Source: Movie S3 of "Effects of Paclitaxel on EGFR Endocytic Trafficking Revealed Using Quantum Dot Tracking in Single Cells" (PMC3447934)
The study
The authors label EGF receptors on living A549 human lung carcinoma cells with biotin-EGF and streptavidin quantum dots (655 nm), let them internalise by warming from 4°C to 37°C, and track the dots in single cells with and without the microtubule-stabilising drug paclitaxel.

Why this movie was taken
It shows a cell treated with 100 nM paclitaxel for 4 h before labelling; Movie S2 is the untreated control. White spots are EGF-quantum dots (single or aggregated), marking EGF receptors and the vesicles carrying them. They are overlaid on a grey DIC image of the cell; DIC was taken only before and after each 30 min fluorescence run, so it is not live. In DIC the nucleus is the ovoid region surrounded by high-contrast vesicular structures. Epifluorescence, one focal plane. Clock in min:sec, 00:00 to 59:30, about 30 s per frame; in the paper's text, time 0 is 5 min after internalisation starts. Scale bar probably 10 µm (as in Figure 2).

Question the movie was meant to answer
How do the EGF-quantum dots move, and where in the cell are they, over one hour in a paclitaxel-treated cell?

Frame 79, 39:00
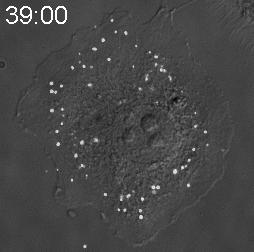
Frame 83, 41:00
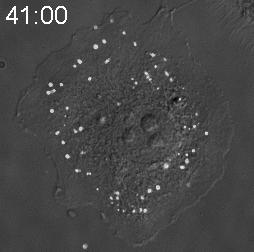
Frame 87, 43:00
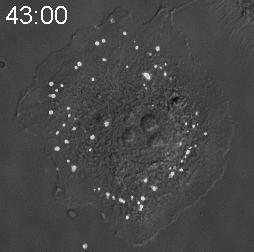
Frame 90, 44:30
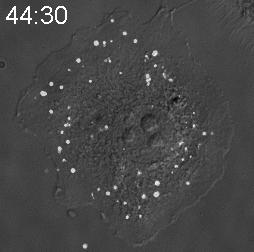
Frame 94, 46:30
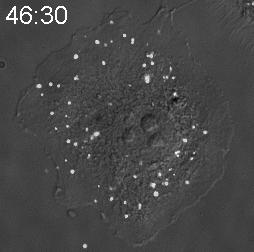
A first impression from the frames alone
Large carriers hold a near-fixed constellation for minutes while a close neighbour travels freely. Seen: two bright EGF-quantum dot carriers at the top of this cluster keep the same sites within a few tenths of a micrometre by eye in every sampled frame from 39:00 to about 46:30. One of them stays until about 48:00. A third carrier a few micrometres below holds its site from about 39:00, possibly from 35:00, to 46:30. A neighbour between them moves outward at 43:00-45:30, so the local cytoplasm does allow transport. The notes describe jitter and bidirectional shuttling, which does not predict such stillness. Inference: there may be two carrier states, engaged on tracks and anchored. The anchor could be actin, intermediate filaments, ER contact, or entrapment between paclitaxel-induced bundles. Release is carrier by carrier (about 46:30, then 48:00), suggesting individual tethers.

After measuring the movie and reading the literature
Three endocytic carriers stay parked for minutes
In one paclitaxel-treated lung cancer cell, three neighbouring vesicles carrying EGF receptors jiggle within about 0.2 µm of the same spots for 7 to 9 minutes while a neighbour leaves, and measurement shows them as the slow end of a range of stop-and-go motion, with no sign of a separate anchored class.

Do some EGF-carrying vesicles in a paclitaxel-treated cell sit in an anchored state, distinct from vesicles that travel on microtubules? The first reader thought so, from three spots that kept their places while a neighbour left. The decisive tests, fast recordings with labelled cytoskeleton and release drugs, cannot be run on this film.

The stillness is real in three of three carriers. Tracked in every frame, they stay within a radius of gyration of 0.72-0.79 pixels (about 0.2 µm) for 7-9 minutes, with steady brightness and a mean-square displacement that levels off. Drift and frozen frames do not explain it: a dot outside the cell moved about 0.1 pixel per frame, and the three carriers' steps are unrelated. They are confined rather than fixed: that dot has a radius of gyration of only 0.17 pixels.

The rest of the story weakens. The neighbour had itself lingered for about 22 frames, if more loosely (1.63 pixels), before moving outward. Only one of the three clearly leaves its site as described: B shifts by 2.5 pixels and stays nearby, C creeps inward and parks again. Site A is also empty for one frame at 37:30.

The reader's own refutation test was one continuous distribution. With two fixed dots removed, 179 fifteen-frame windows fit one component better than two. The cluster lies at the slow tail, about the 5th-7th percentile. I did not measure how rare a second class would escape this test.

The best reading is ordinary stop-and-go transport: carriers jiggle in a small cage, run, then dwell again. That is seen in this one cell; what holds them (bundles, engaged motors, endoplasmic reticulum, actin) is untested.

The source paper covers most of this. It describes directed phases separated by non-directed ones, defines constrained motion as near immobility, counts it in Figure 4, and proposes that lysosomes are anchored peripherally. I found no minute-long dwell times there. Run-and-rest endosomes, pauses at tight microtubule intersections, tethered endolysosomes beside motile ones and motor-engaged pauses are known.

One hint remains. Tight dwells appeared in 11 of 179 treated windows and none of 144 control windows, whereas the paper finds less constrained motion with paclitaxel over about two seconds. Against it: one cell each, few distinct sites, at least one at the cell edge, equal medians after brightness matching, and looser dwells in the control too.

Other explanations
1. Separate anchored state with one tether per carrier (first reader), about 15%. For: three neighbours held while another left, and held more tightly than it had. Against: no second mode in Rg; only 1 of 3 clearly released as described; B stayed nearby and C crept. Limit: 179 windows could hide a rare class.
2. Caging by, or motor engagement on, peripheral paclitaxel bundles: a possible mechanism for the best explanation. Fig. 2D shows such bundles in other cells; none imaged here, so untested.
3. Carriers already in peripheral lysosomes that move little: a contributor, about 30%. Manders overlap with LAMP-1 is about 0.8 at 45 min in treated cells (Fig. 5D); identity of A, B, C unknown.
4. Spots stuck on glass or outer membrane, under 5% for A, B, C: they jiggle more than the outside dot, and A and C later move. It is likelier for some of the other tight sites at the cell edge.
5. Site refilled by different carriers between 30 s frames, about 10%. Steady brightness (CV 0.11-0.13) argues against; A at frames 75-77 is ambiguous.
6. Drift, frozen frames or display, under 2%: steps of A, B, C are uncorrelated, cell-wide step correlation 0.00-0.02.

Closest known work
Nearest: PMC3447934 (source, opened): same cells, label and drug; constrained mode and dwell-run-dwell described. Left as new: only the minute-scale dwell of particular neighbouring carriers.
PMC3167862 (opened, passages): early endosomes 'switch in a probabilistic fashion between periods of motion (i.e. runs) and stationary pauses (rests)'. Same behaviour; different marker, no paclitaxel.
PMC8316374 (opened, passages): confined, free and directed endolysosome tracks; SNX19-ER tethering makes some less motile than neighbours in the same field. Closest to the tether idea; 20 s-1 min films, other cells.
PMC5482975 (opened, passages): endolysosomes pause at tight microtubule intersections by vesicle size, in cells stabilised with low-dose paclitaxel plus nocodazole. Microtubules were imaged there.
PMC12937800 (opened, passages): pauses argued to be motor-engaged and active, for Rab6A vesicles.
PMC4930482 (not opened; abstract opening): relatively immobile perinuclear cloud, dynamic periphery; here the dwells are peripheral in a drug-treated cell.

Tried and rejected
Two-population fit: preferred two components only while two fixed dots were included; one component without them. Collective release at 46:30-48:30: A, B and C seemed to move inward together, but B moved 0.4 px in x while C moved 5.3 px over frames 94-97. Drift as cause: under 1 px in the window. DIC registration: uninformative, DIC is frozen. Rg versus distance from nucleus: none (rho -0.09, p 0.25); brighter spots are not stiller (rho +0.26), so large size does not explain stillness. Fisher p 0.0014 for S3 versus S2: not used, since windows are not independent and there is one cell each.

